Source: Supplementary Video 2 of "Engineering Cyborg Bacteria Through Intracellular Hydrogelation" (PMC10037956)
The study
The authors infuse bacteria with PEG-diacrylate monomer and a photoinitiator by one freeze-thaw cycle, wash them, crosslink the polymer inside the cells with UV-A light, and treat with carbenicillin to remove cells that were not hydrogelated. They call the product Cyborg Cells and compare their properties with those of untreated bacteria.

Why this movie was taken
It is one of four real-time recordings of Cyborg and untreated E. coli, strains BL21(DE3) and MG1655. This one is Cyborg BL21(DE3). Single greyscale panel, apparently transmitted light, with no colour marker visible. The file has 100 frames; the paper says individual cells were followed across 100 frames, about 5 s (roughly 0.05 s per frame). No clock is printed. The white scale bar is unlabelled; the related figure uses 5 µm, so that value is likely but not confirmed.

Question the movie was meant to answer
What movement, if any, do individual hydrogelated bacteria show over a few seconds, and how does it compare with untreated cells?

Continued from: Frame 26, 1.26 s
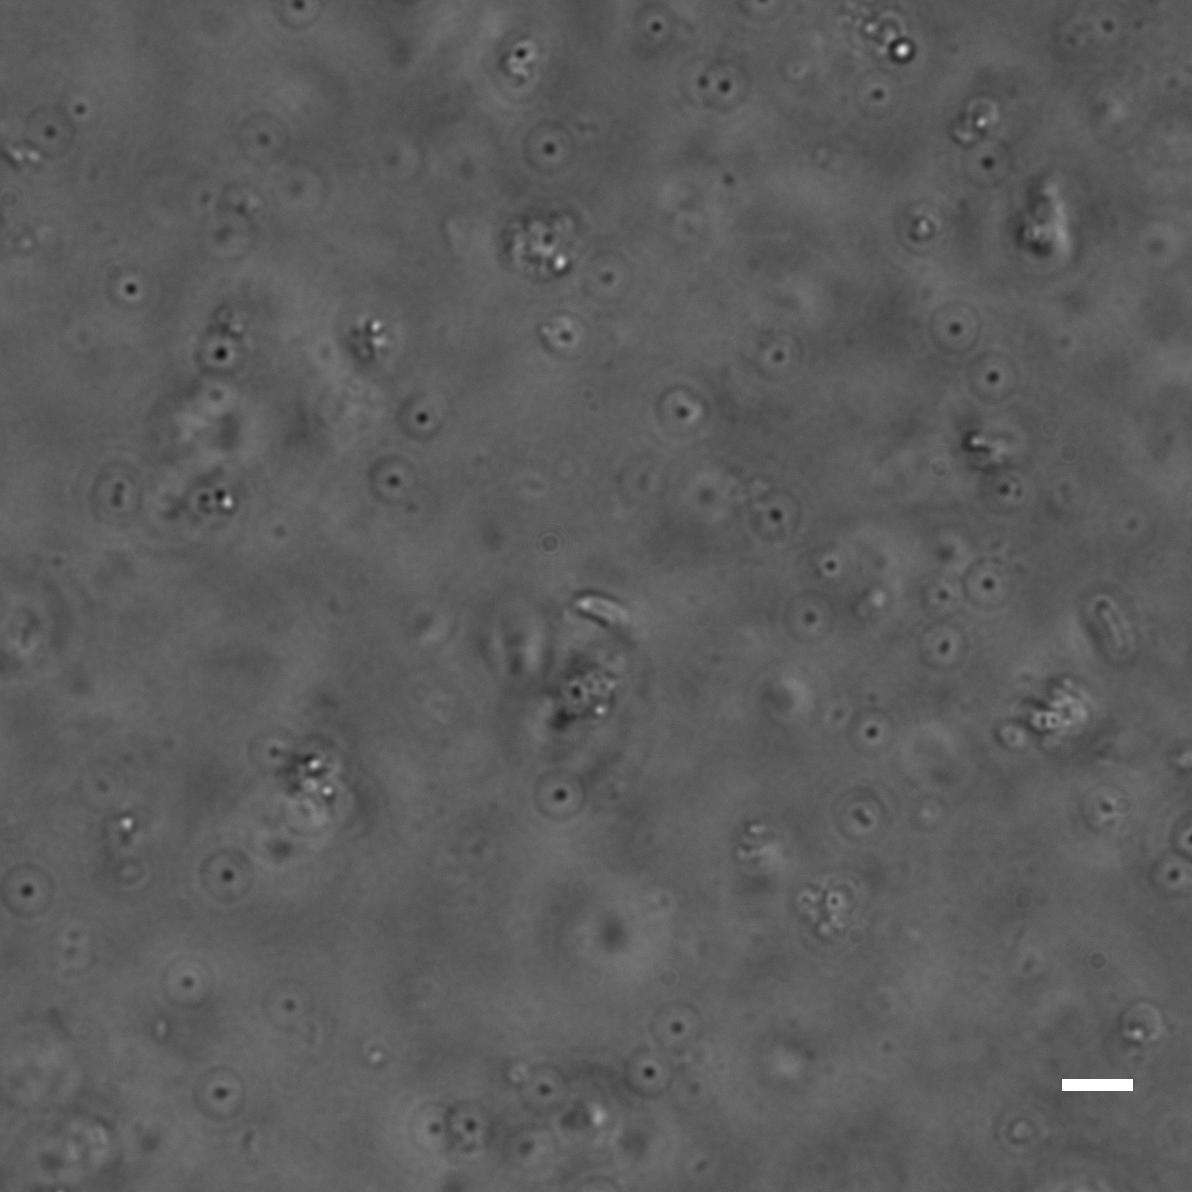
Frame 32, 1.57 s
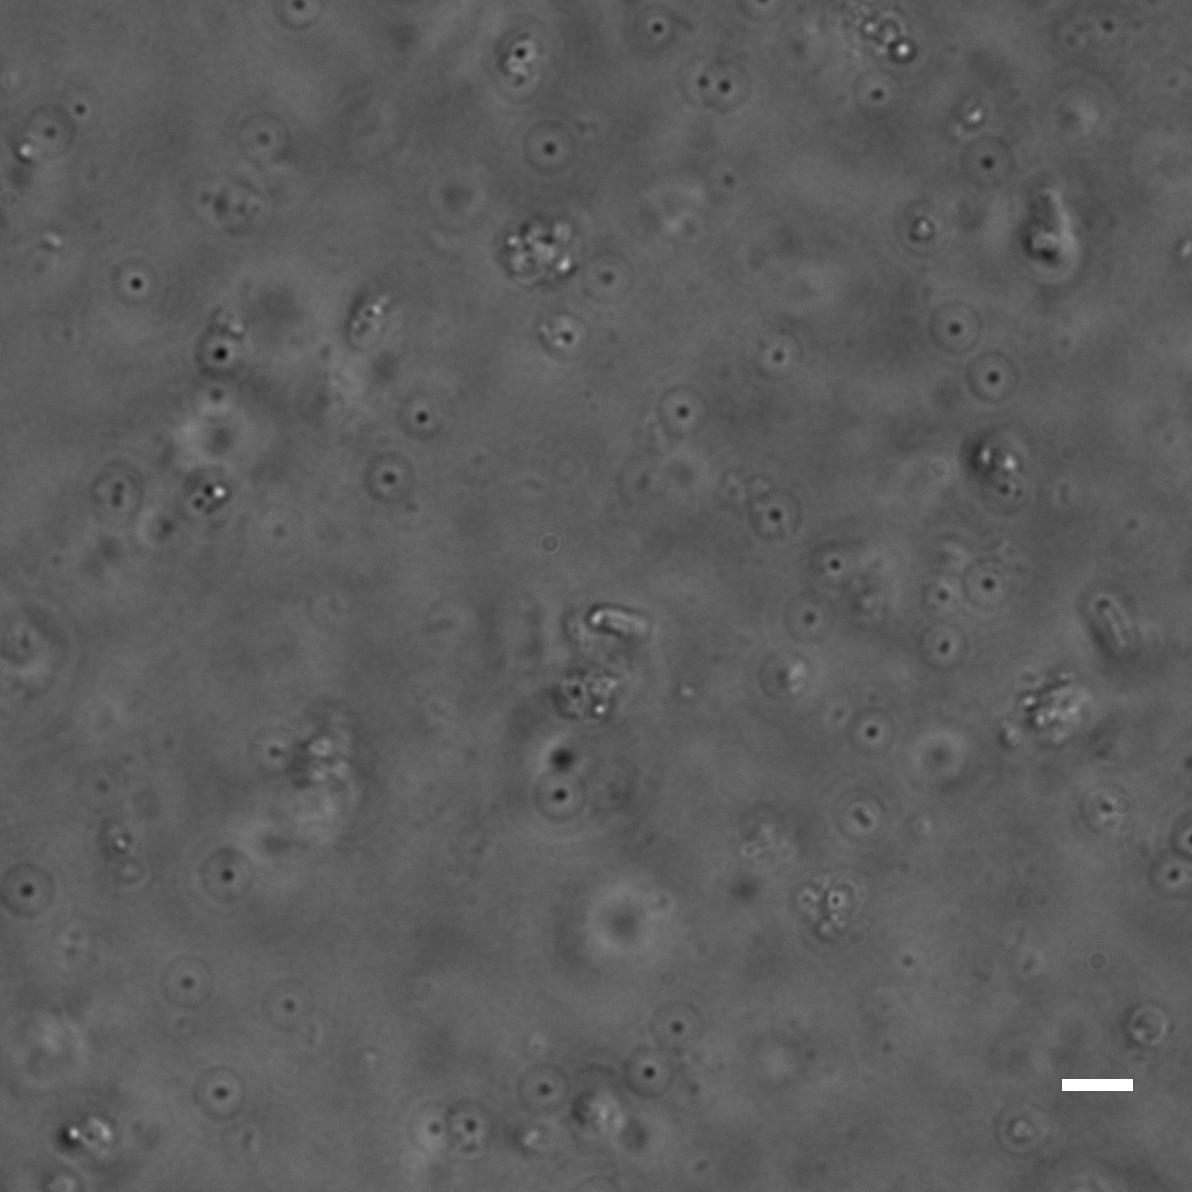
The bacteria are still being moved passively, and none makes a sustained run. The tilted rod shifts about 1 µm as a whole and straightens into a short, level outline, so its bowed look came from tilt. A small particle comes into focus beside its end from 1.41 s and fades again, while the rod keeps shifting. This weakens my anchor idea further: the rod is probably free, or only loosely held.

A dark, defocused body leaves the central cluster and moves about 2.5 µm toward a stationary core, but it does so in two steps with a stall between them. Steady flagellar thrust would more likely give continuous progress, although two steps in the same direction are also larger than expected from diffusion at the nominal timing.

The small aggregate that overlapped another core moves off, leaving the core in place, so the contact did not hold. One clump defocuses while another sharpens, and the stationary cores stay sharp, so the aggregates are moving through depth independently.

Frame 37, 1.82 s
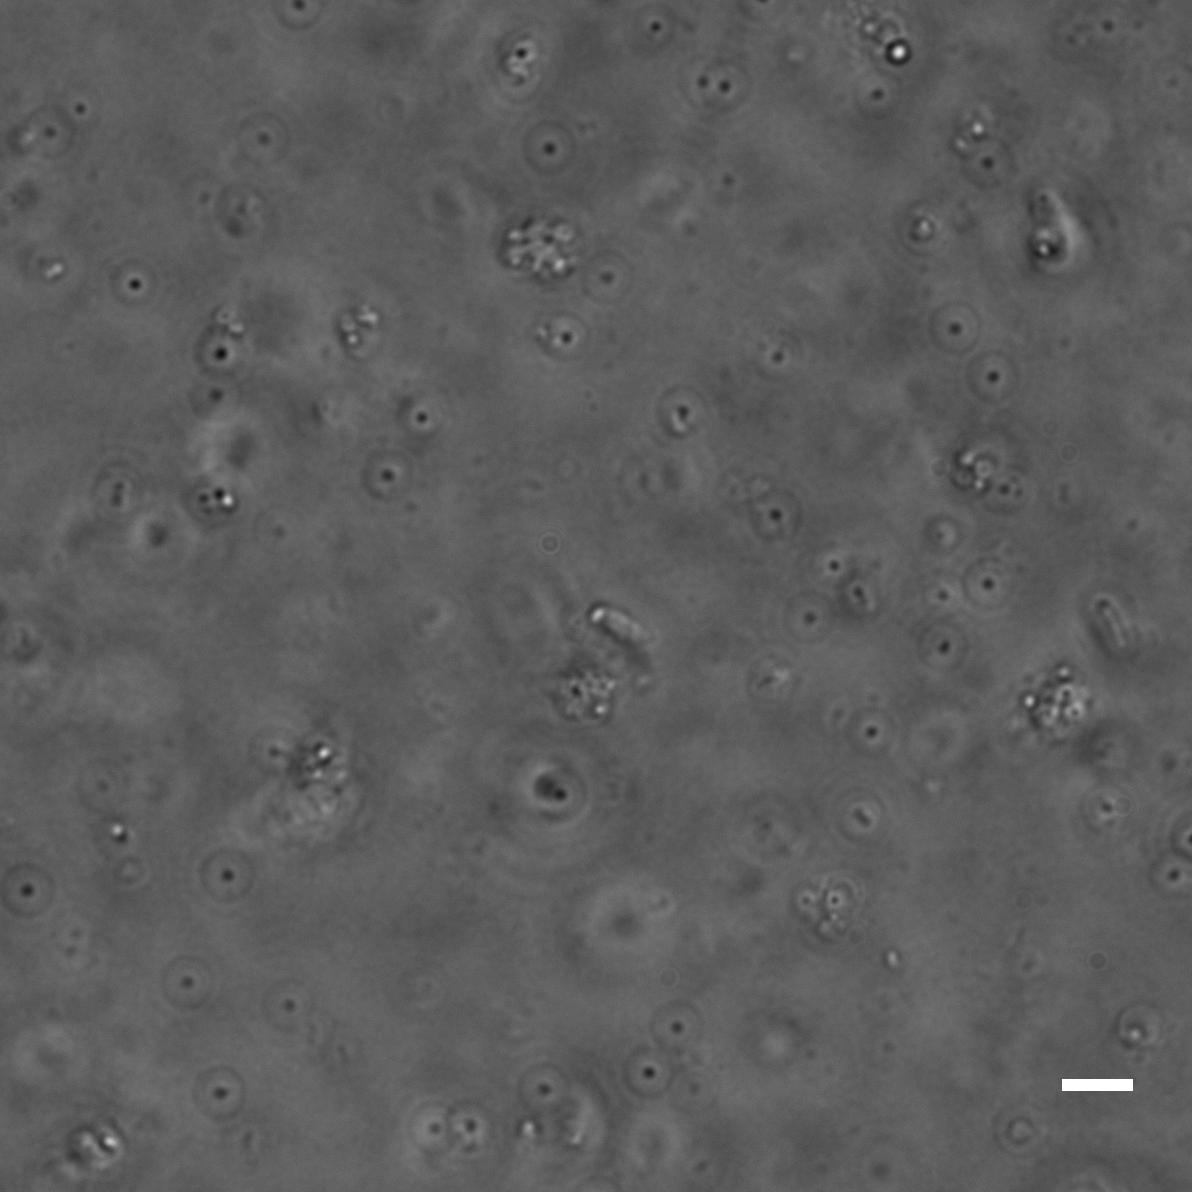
The free bacteria are still being turned and carried passively, and none swims. The dark body that had approached the stationary core in steps closes in by about 1.2 µm by 1.72 s, swinging round to the core's flank as it does, then overlaps it to 1.82 s while the core holds still. Halting there suits either brief sticking or a chance overlap at different depths; 0.1 s is too short to call it adhesion, since the earlier small aggregate came away.

The tilted rod first levels by 1.67 s, then swings back by about 30°, its far end dropping and darkening as it probably tips out of focus. Its near pole moves less than 1 µm here, but it has already travelled about 2 µm since 0.96 s, and the small particle beside it has travelled too. The particle is therefore probably debris attached to that pole, rather than a point fixed to the glass. Rocking that reverses fits passive buffeting better than a motor-driven tether.

Elsewhere a small cluster turns from an elongated to a rounder view, and a bright body appears and fades within about 0.15 s among cores that stay sharp, so it is moving through depth.

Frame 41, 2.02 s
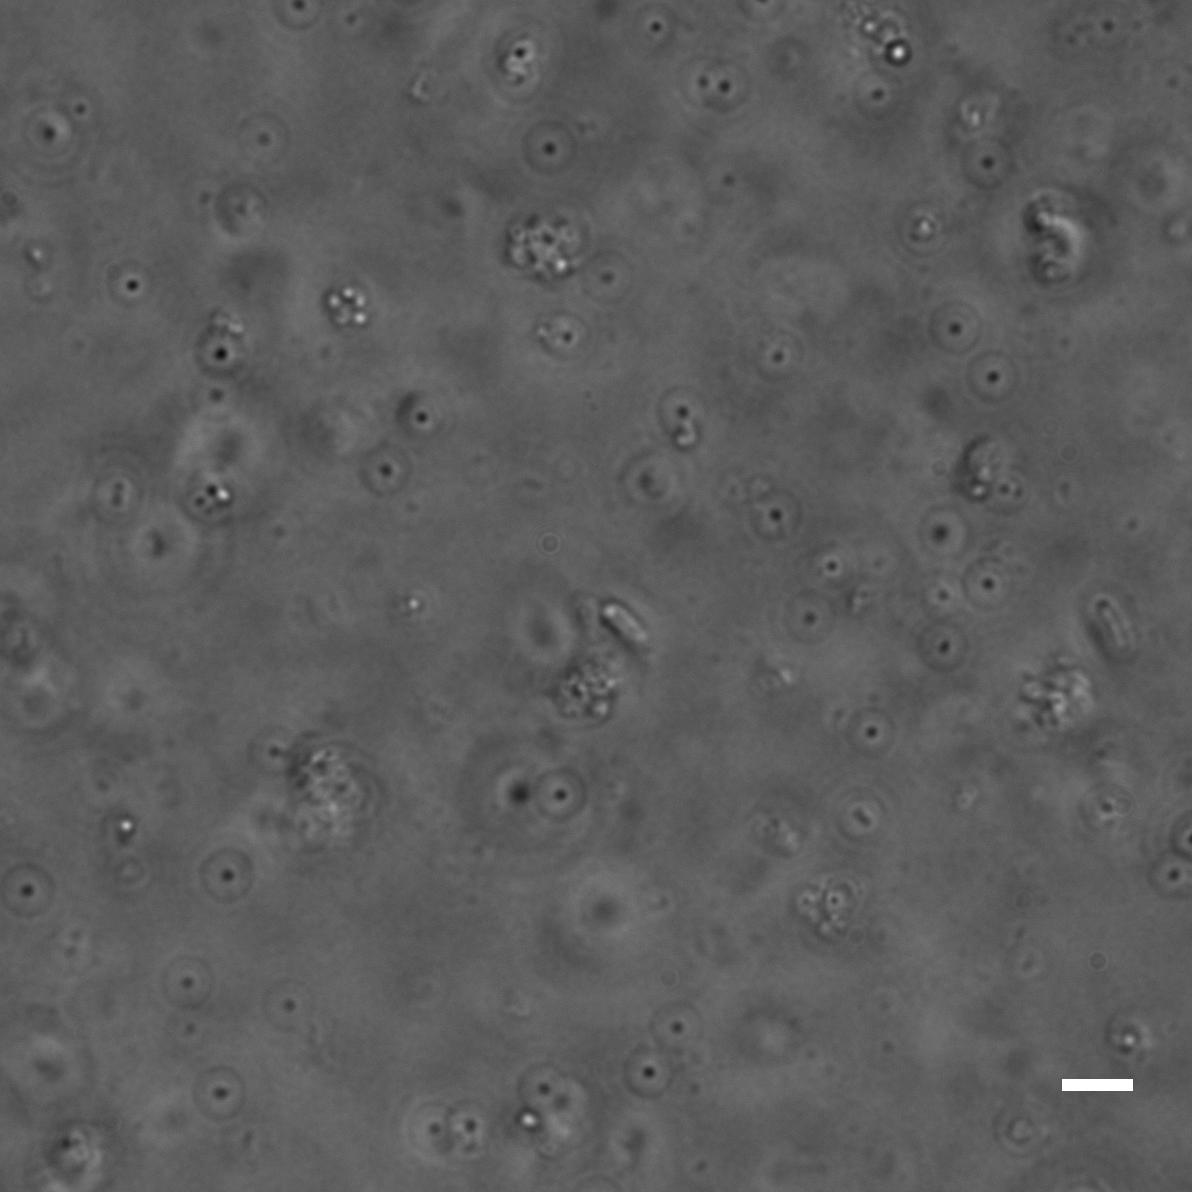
The free bacteria continue to be buffeted passively, and none swims. The dark body resting against the stationary core stays there at 1.87 s, separates by 1.92 s, and ends about 3 µm from it, centre to centre, while the core holds still. It had come from the central cluster but leaves at roughly a right angle to that approach. The contact was therefore transient, either brief sticking or simple overlap at different depths, and two or three steps away from it are too few to call thrust.

The tilted rod's far end comes back toward focus from 1.92 s, giving a clear, straight outline by 2.02 s, while its near end shifts less than about 1 µm. This return fits passive rocking.

A small cluster moves about 1.8 µm and sharpens into a knot of several compact bodies. A cluster that size should diffuse only about 0.3-0.4 µm in this time, so local stirring or longer real frame intervals remain likely. Other bodies sharpen or blur independently, showing continued movement through depth.

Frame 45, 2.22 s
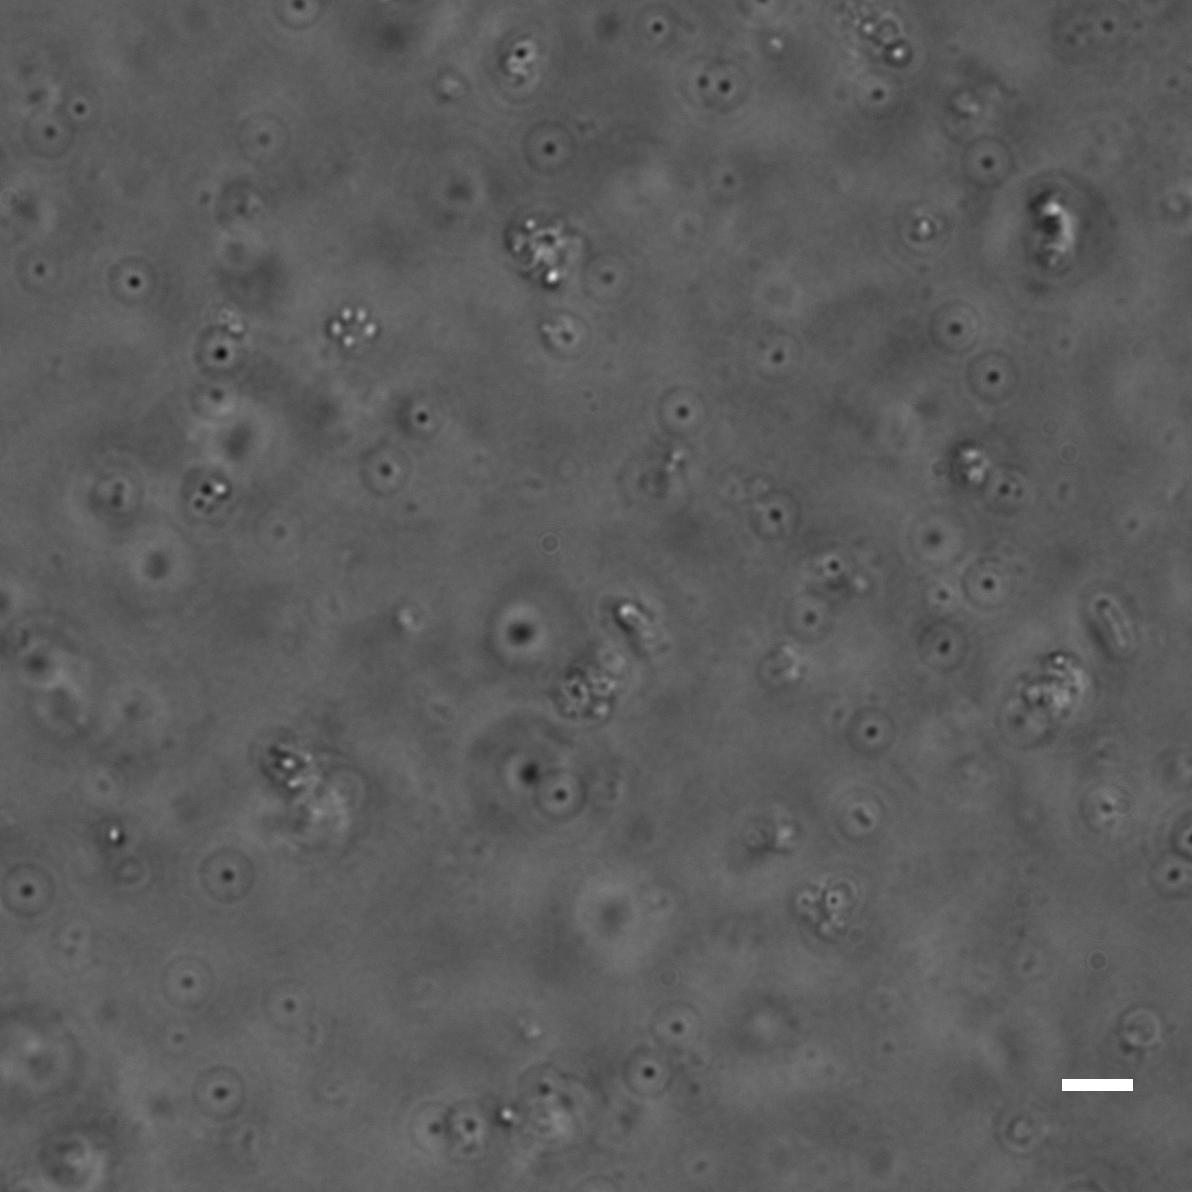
The free bacteria and aggregates are still rotating and wandering passively, and none swims. The small knot of compact bodies flattens in outline by 2.12 s, then opens into a ring of six or seven bodies about 3 µm across by 2.22 s while shifting about 1.5 µm. The members stay together, so this is probably one bound aggregate turning to show another face; whether each is an intact cell or debris remains unclear.

The defocused bacterium beside the tilted rod shortens by 2.07 s, lengthens slightly, then becomes a compact dark core by 2.22 s. If it is the same body as before, the roughly 0.15 s between these near-end-on views, against 0.3 s earlier, suggests irregular tumbling rather than steady motor rotation.

The rod's far end blurs again while its near pole moves only about 1 µm, which fits further rocking. A small bright aggregate also leaves a stationary core, so their contact was only brief or apparent.

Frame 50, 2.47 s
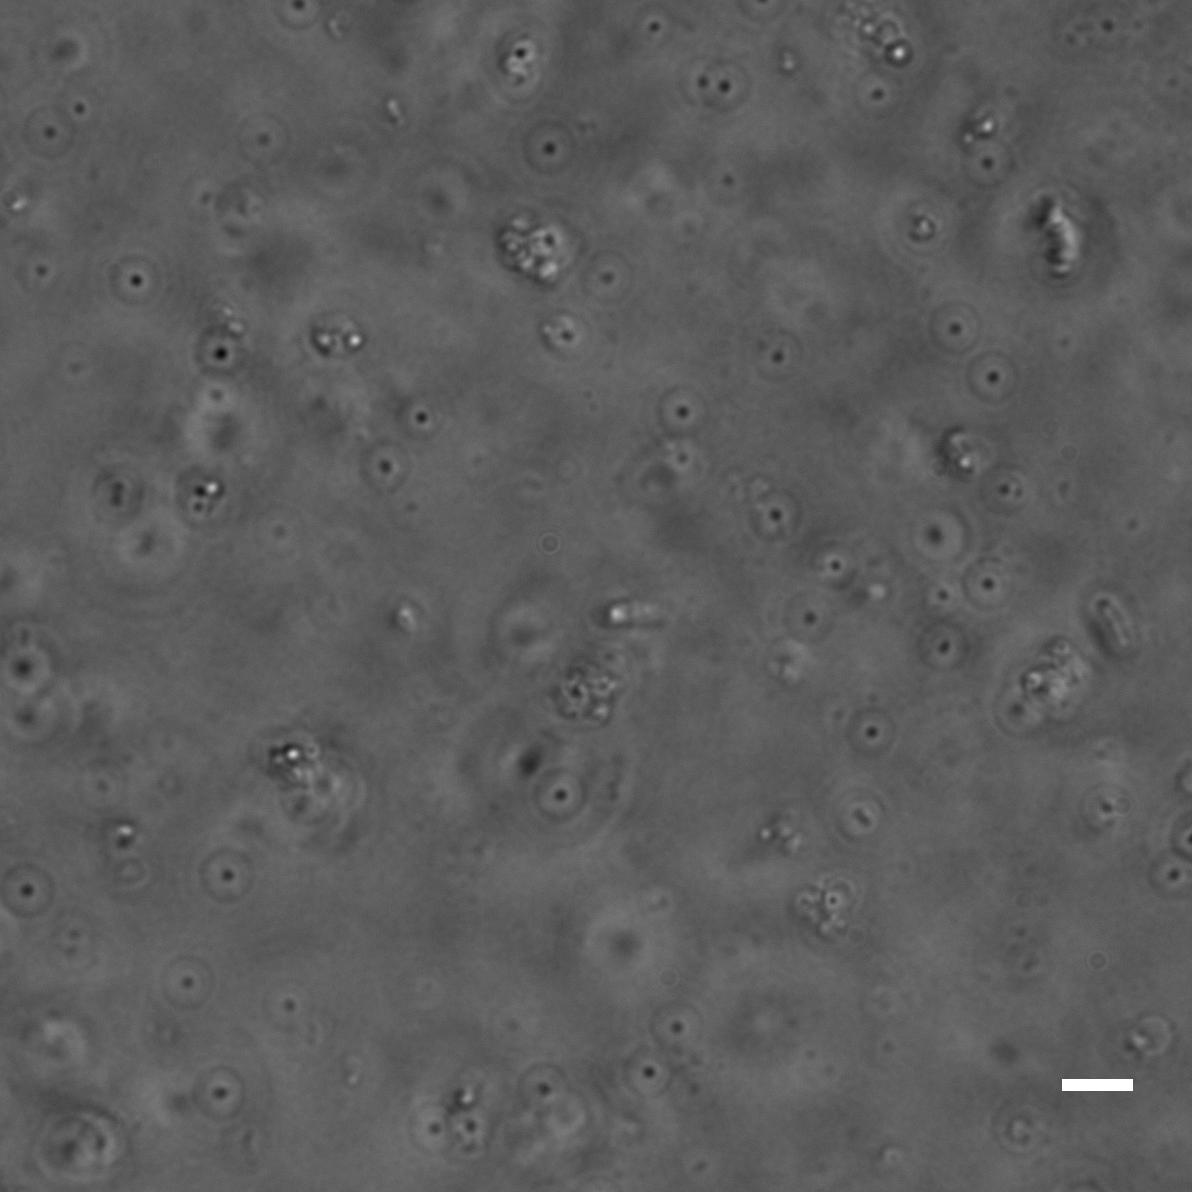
The free bacteria keep turning under passive buffeting, and none swims. The tilted rod makes its largest swing yet, from steeply tilted at 2.27 s to nearly level at 2.42 s, roughly 40-45° in all and mostly in the first 0.05 s. Its near pole shifts less than about 1 µm here, but it now lies about 3 µm from where it was at 0.96 s, so glass is not holding it. The rod returns to the level pose it held at 1.67 s: it rocks back and forth, unlike a tether turned by a motor. A free rod this long should diffuse only several degrees in 0.1 s, so timing or local stirring is still unresolved.

The defocused bacterium nearby loses its strong dark core by about 2.32 s and is still pale at 2.47 s, probably from tipping or moving through depth; this fits irregular tumbling. The ring of bodies turns into a flattened row with about 1.4 µm of net shift, its members still together, as a bound aggregate would. The stationary cores stay put.

